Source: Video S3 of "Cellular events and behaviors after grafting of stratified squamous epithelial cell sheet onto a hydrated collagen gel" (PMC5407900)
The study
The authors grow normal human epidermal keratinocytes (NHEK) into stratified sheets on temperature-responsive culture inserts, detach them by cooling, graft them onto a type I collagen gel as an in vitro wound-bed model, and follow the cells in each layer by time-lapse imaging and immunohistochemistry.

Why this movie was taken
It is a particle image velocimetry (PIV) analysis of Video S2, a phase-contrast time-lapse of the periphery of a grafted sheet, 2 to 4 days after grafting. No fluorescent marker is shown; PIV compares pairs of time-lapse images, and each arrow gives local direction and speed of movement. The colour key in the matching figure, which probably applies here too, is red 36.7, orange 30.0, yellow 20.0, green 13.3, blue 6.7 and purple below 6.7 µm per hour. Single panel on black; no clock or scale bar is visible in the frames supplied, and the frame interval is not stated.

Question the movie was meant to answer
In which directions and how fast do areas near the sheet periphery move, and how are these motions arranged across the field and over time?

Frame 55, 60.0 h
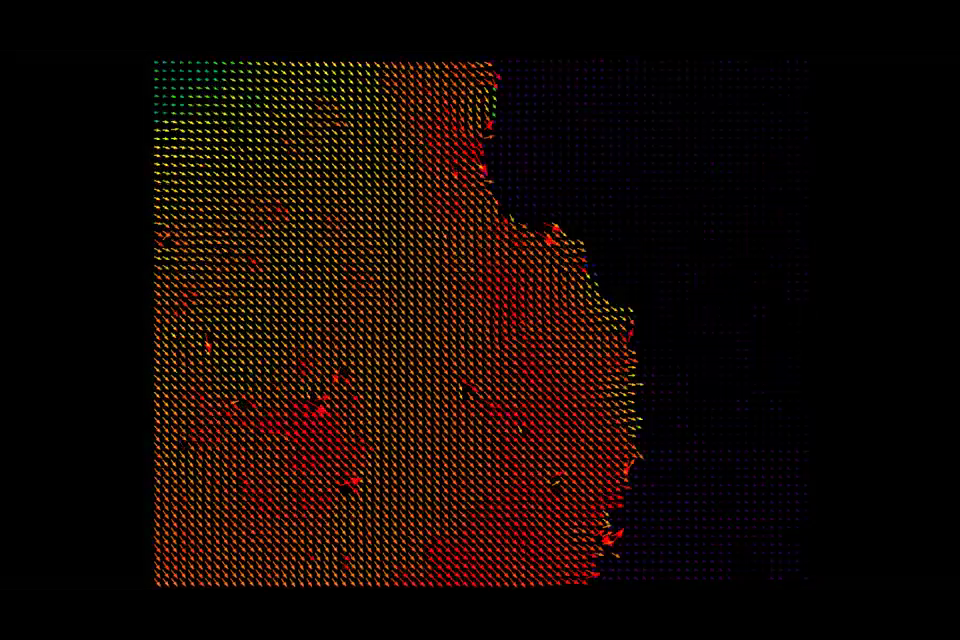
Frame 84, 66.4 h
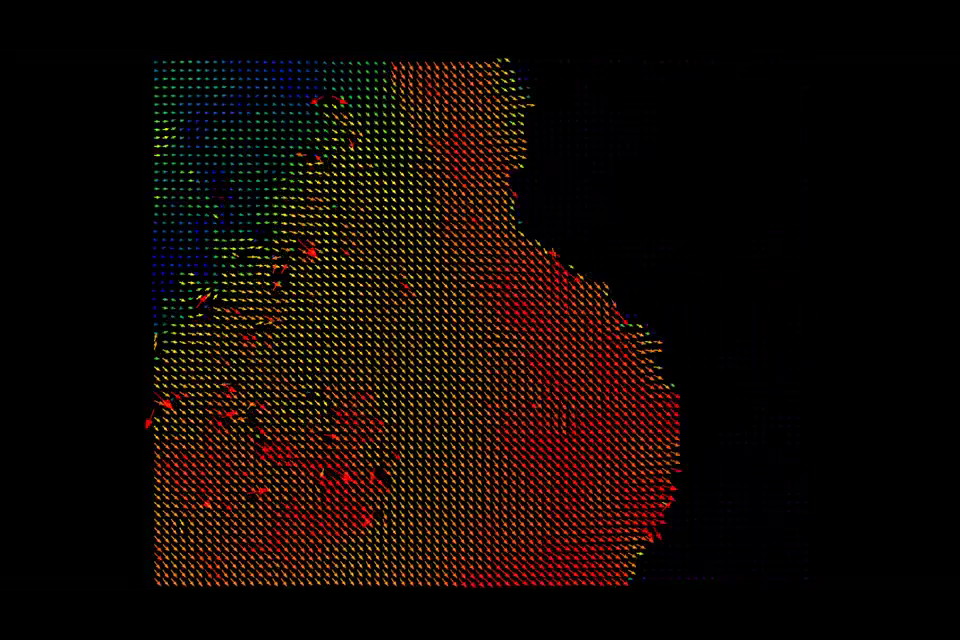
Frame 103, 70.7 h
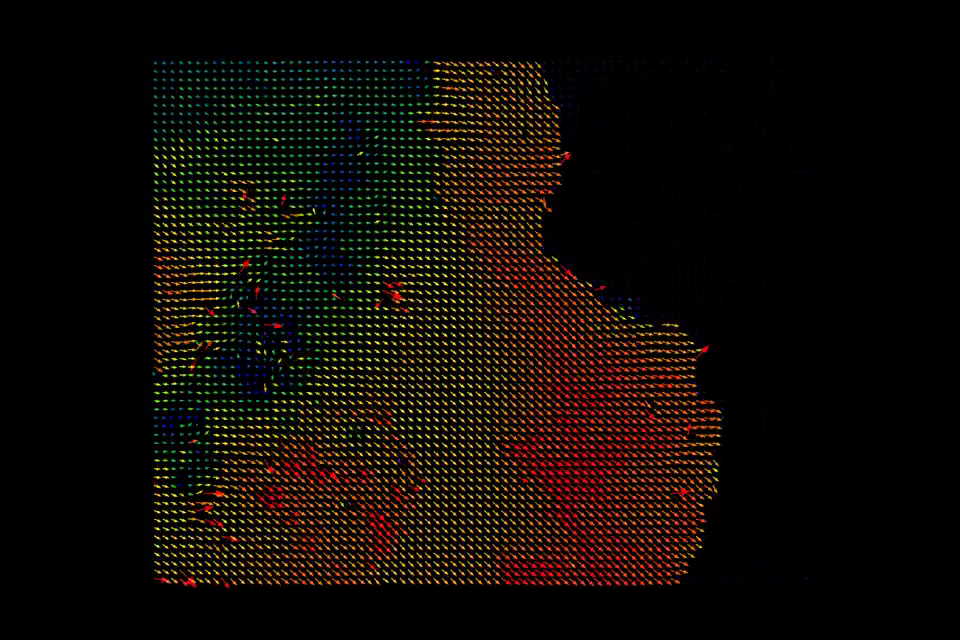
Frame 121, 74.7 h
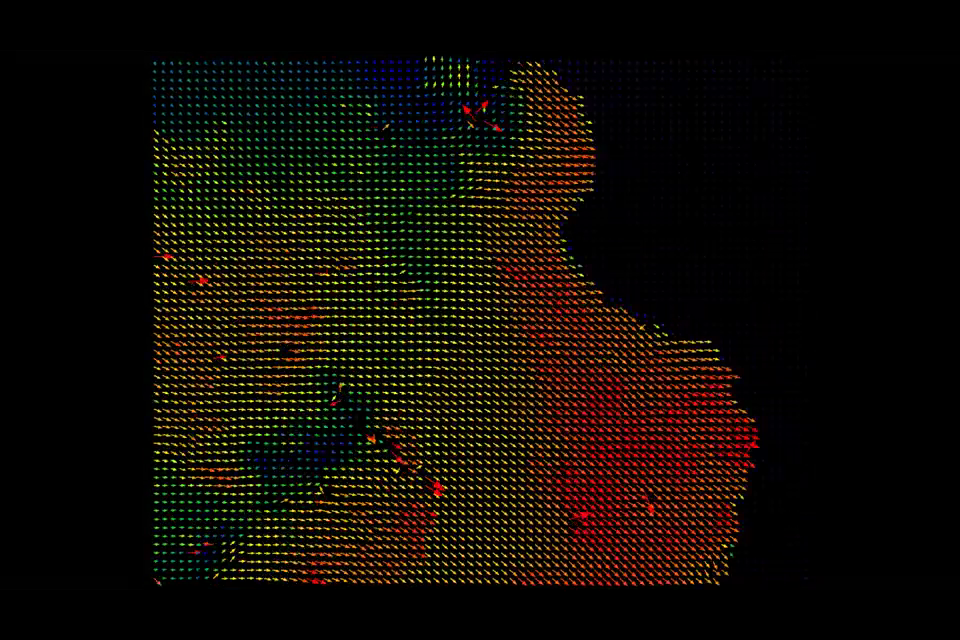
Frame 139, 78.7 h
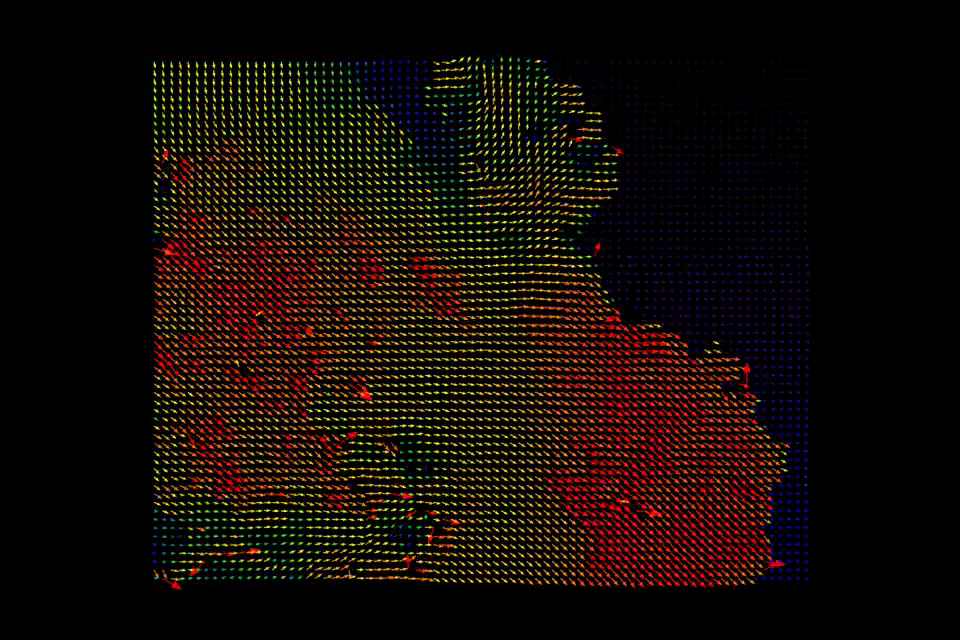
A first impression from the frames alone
A band of slow, disordered motion travels downstream through the sheet several times faster than the cells, and tissue behind it recovers. Seen: the slow domain grows in the upstream corner from about 63 h. Slow cores then occupy successively more downstream tissue (67.1, 69.8, 72.7, 74.7, 76.7 h) while the corner regains 20 to 37 µm per hour. The notes put its shift at roughly 100 µm per hour against 7 to 13 for its own cells. Inference: slowing and recovery are relayed between coupled cells, because a carried clump or the edge of a sliding layer could not outrun the tissue. Established: mechanical waves described in other epithelia run backward from the front, and ERK waves run against cell movement. This one runs downstream along the margin, so neither maps on simply. It starts far from any visible free edge, so its trigger may lie outside the field.

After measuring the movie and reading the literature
A slowing pulse sweeps forward through grafted skin
In one grafted sheet of human skin cells, a single pulse of slowing and stretching swept forward through about half of the imaged interior at about 80 µm per hour, four to seven times faster than the cells, and the tissue it passed slowed and then mostly recovered.

First, the limits. This is one pulse in one sheet, with 0 clear repeats in 4 other movies, and nothing here tests its cause.

Two days after grafting, the visible edge of this keratinocyte sheet was sliding towards the lower right at 20-25 µm/h. The first reader saw a slow band pass through the interior and thought it outran the cells. It does.

Video S3 refreshes only about every 1.3 h, so I recomputed velocities from raw Video S2 at twice that rate. The gel was almost still. From 64 to 78 h the slowest moment swept across about half of the imaged interior (442 of 888 points) at 82 µm/h (95% 78-87, R2 0.98), heading 40° below horizontal, nearly the way the tissue was already moving. None of 300 matched random fields reproduced this. An independent patch tracker gave 79 µm/h in the lab frame and 55 relative to the tissue. Successive patches slow and recover in turn, so it is not a carried clump.

Tissue stretches ahead of the pulse and compresses behind it. Mean speed falls from about 23 to 11.5 and returns only to 19 µm/h. Image texture, measured without PIV, coarsens and then becomes finer, though focus could contribute. Fine and coarse image detail and bright particles slow together, which argues against a two-layer illusion without excluding it. The pulse weakens as it travels. "Disordered", "parallel to the margin" and "100 µm/h" are not supported.

What carries it is inference. An active relay of contractility or signalling, and a passive front of changing grip on the gel, both fit. It enters from outside the field.

The only stage-matched movie, S6 on fibroblast gel, shows no pulse. Injected pulses of 8-11 µm/h were recovered there at every start time, weaker ones only sometimes. In S4 a dip occurs nearly everywhere at once, which is what a global stall looks like and what the S2 pulse does not.

The paper describes synchronous clusters and back-and-forth movement, and Fig 4B shows a later time; I found no travelling pulse in the text read or in Figs 4, 6, 7 and S3. The nearest opened paper, Tlili and colleagues, finds periodic waves running backward from the front, and remarks that simulations had predicted forward ones. What is left as new is a single forward-running pulse in a stratified sheet. Replicate grafts, a wider field, layer labels, and traction or ERK readouts would decide.

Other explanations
1. PIV failure or display artefact. For: held maps, slightly lower correlation. Against: recomputed PIV smooth; independent 27-pixel patch tracker gives 79 µm/h. About 3%.

2. Carried clump, fold, or a layer sliding at the band's speed, or a changing mixture of two layers. For: the sheet is layered and the authors note that upper and basal layers appeared to move differently. Against: pulse moves 55-60 µm/h relative to the material; no image boundary follows the contour; near-double peaks in at most 4% of windows; fine and coarse detail slow together, and 24 bright-particle steps inside the pulse stay within a median 2.1 µm/h of the tissue. These are not true layer labels. About 6%.

3. Passive front of changing grip on the gel, peeling or stick-slip. For: the whole sheet was sliding, and the paper reports changing adhesion and shrinkage; decay along the path fits a passive disturbance too. Against: nothing decisive. About 30%.

4. Two slow field-wide changes whose minimum only appears to move. Against: core translates about 1.2 mm; two modes capture 81% of residual variance, one travelling slope 76%. This comparison alone is not decisive. About 5%.

5. Medium change or temperature. Expected to be near-simultaneous, as the S4 dip is, not a 14 h sweep. Under 2%.

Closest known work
Nearest: PMC5990758 (Tlili 2018; opened by passages). Same: cells slow and recover as velocity waves pass, with small density changes and strain-polarity coupling. Different: monolayer strips, periodic, and backward from the front, against cell motion. It notes that earlier simulations predicted forward waves while the experiments it discusses show backward ones. Left as new: one forward-running solitary slow-and-stretch pulse in a stratified human sheet.

PMC4109844 (Zaritsky 2014; opened by passages): pulse-like waves of acceleration and stretching, backward from a wound edge. Different direction, and speed-up rather than slow-down.

PMC6131553 (Lång 2018; opened by passages): confluent HaCaT keratinocyte sheets migrating without wound edges, average peak 37 µm/h. No travelling slowing pulse in passages read.

Not opened, search openings only: PMC8548211 and PMC7935486, ERK waves; PMC3725511, soliton-like pulse in Dictyostelium; PMC10039078, velocity wave in rotating spherical tissue, apparently incompressible.

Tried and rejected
PIV artefact: recomputed PIV and separate patch tracking. Stage drift: gel too still. Chance: surrogates. Standing modes: SVD and slope scan. Carried material: material-frame speed. Layer mixture: two texture scales and bright particles agree. Disorder inside the band: not supported. A wave train: the later slow episode at 77-97 h fits a plane less well (R2 0.83), so not claimed. Early fast patches: not analysed as waves. Repeat elsewhere: none. S4's earlier weak fits (R2 0.50, 0.85) did not hold up: the dip is field-wide and near-simultaneous. A first injection script crashed and was rerun.

